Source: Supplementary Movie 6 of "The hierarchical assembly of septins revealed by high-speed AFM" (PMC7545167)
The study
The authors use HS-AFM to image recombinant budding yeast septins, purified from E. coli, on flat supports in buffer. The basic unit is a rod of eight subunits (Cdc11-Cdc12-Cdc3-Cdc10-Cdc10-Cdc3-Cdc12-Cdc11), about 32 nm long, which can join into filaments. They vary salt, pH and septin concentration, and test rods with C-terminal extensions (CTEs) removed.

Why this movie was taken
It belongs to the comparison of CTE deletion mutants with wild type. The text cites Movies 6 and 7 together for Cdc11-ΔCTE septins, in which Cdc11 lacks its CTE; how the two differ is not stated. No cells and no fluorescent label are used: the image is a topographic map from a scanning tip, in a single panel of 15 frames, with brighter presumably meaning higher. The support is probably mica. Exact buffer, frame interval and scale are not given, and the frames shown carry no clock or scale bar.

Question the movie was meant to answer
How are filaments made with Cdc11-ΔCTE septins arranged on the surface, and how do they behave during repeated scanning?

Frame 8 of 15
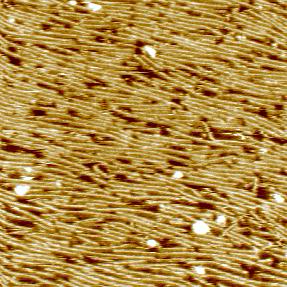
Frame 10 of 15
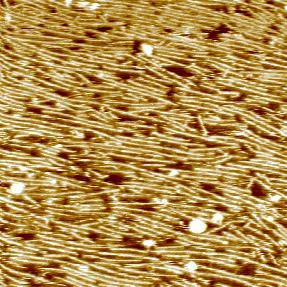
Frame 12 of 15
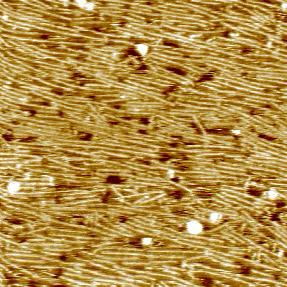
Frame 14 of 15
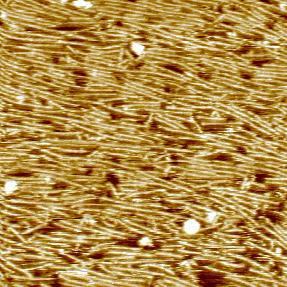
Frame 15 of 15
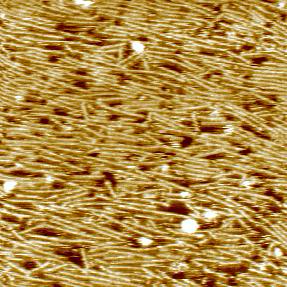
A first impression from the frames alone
Misoriented filaments accumulate while coverage and main direction are kept. Seen: few short pieces lie out of register before frame 8; afterwards longer oblique or steep pieces appear at several separate sites, and crossings are commoner in frames 11-15 than at the start (earlier notes: share lying >25° off the main direction, below about 0.5% through frame 7, about 3% in frames 11-15). Inference: filaments may break and reanneal, or rods may land at new angles, faster than packing realigns them. The layer would lose orientational order without losing mass. Tip force is an equal candidate.

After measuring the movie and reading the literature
Scanned septin filament layer loses its alignment
In two of two movies of a mutant yeast septin layer, short filament pieces turn out of line as the microscope tip keeps scanning. The layer becomes less ordered without visibly emptying, probably because scanning breaks fragile filaments, though no unscanned area was filmed to prove it.

Septin rods join end to end and, on mica, pack into a sheet of parallel filaments. Here the rods lack the C-terminal tail of Cdc11, the subunit at each rod end. Early frames show a well-aligned sheet with small gaps; later frames show short pieces lying steeply across it.

The cause is untested: no area was left unscanned, and no matched wild-type sheet was filmed. What follows about the tip is inference.

The change itself is real, in 2 of 2 movies of this mutant. In Movie 6 the area more than 25° off the main direction rises from 0.5% to 7.6% in the surface patch present in every frame, and affected tiles from 0 to 33 of 64. It creeps before frame 8, climbs at 8-9 and then grows more slowly. Images soften too; matched degradation of frame 1 gives about 2-2.5%, perhaps a third of the effect. Gap directions, which depend less on filament sharpness, also lose order, 0.94 to 0.86. Steep pieces stay in place over several frames, far from debris as well as near it. Gap area has no net trend. Movie 7 repeats the loss, 0.95 to 0.87 by gaps, with a partial dip in frames 8-9.

Some measures do not help. A looser line count and the width of the orientation peak cannot be separated from blur. Off-axis pieces lie near gaps, but did so before frame 8. The wild-type sheet in Movie 4 stays steady for over 100 frames, but at 0.84-0.87, the level where the mutant ends, so it does not show that wild type resists.

Correlation along the filament axis falls further than degradation predicts, fitting shorter filaments. The authors say these filaments were fragile, often dissociated during scanning and became shorter, citing Movies 6 and 7. They do not say that alignment worsens; they call it similar to wild type and plot one static value.

My best reading is that scanning breaks weak junctions and freed pieces settle at new angles (about 60%). Turnover without the tip, and loosening after a move to lower salt, remain open; wild-type sheets are less aligned at 150 than 600 mM KCl and this movie's buffer is not given. Tip-driven dissociation in HS-AFM is known. This is a modest, quantified extension of a reported effect, with a practical point: alignment of this mutant should be read from early frames. The decisive test is an equally old area imaged once at the end, for mutant and wild type in one buffer.

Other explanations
1. Tip-independent breakage and reannealing, or landing of rods at new angles (first reader). For: the paper models surface annealing; no net coverage loss. Against: samples were rinsed, so few free rods; no event tracked. Not testable without an unscanned area. About 0.17.
2. Relaxation after a salt change. For: sheets incubated at up to 600 mM KCl; a 150 mM imaging buffer is named in Methods; wild-type sheets are wider in angle at 150 mM (about 44°, Fig. 1e) and visibly less aligned in Fig. S2b than S2e. Against: this movie's buffer is not given. About 0.13; may add to the tip.
3. Image degradation alone. For: contrast falls at frames 7-9; looser line count and peak width cannot separate it. Against: matched degradation gives about a third of the final share, gap orientation also changes, pieces persist. About 0.05; it inflates the size.
4. Debris-driven disturbance: local contribution only, since far areas reach the same level. About 0.03.
5. Drift bringing in new ground: rejected, same rise in the common region. Under 0.02.

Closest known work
PMC7545167 (source, opened) is the nearest: same movies, fragility, dissociation during scanning, shorter filaments. What is left as new: alignment falls with scanning, measured in 2 of 2 movies, where the paper gives one static value and says similar to wild type.
PMC7496922 (opened, passages): HS-AFM scanning disrupts streptavidin-biotin depending on line rate and set point. Same: tip-driven dissociation; differs: single bonds, no filament sheet or orientation.
PMC8099429 (abstract only): ordered assembly of fly septins on membranes; differs: assembly, not loss of order.
PMC11476711 (abstract opening only): Aβ25-35 fibrils aligned on mica; differs in protein, no order loss in the opening.
Eight searches... of titles and abstracts (36 list those returned) found no report of scan-time disordering of a septin sheet; seven of these are the ones relied on.

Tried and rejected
Sharpness loss as whole cause in Movie 6: rejected. Drift: rejected. Debris only: rejected. Wild-type Movie 4 as proof of resistance: withdrawn, since its baseline is already at the mutant end level. Gap enrichment as mechanism: not specific. Late-entered edge strip as a low-dose control: bottom strip stays low to frame 11, but scan ages differ by few frames and the lower left is also late, no conclusion. Structure tensor on Movie 4: contrast too low. Fourier spacing of Movie 7 (18.75 px) unreliable, autocorrelation used. No 32 nm rod repeat resolved, so no lengths in nm. One script failed.

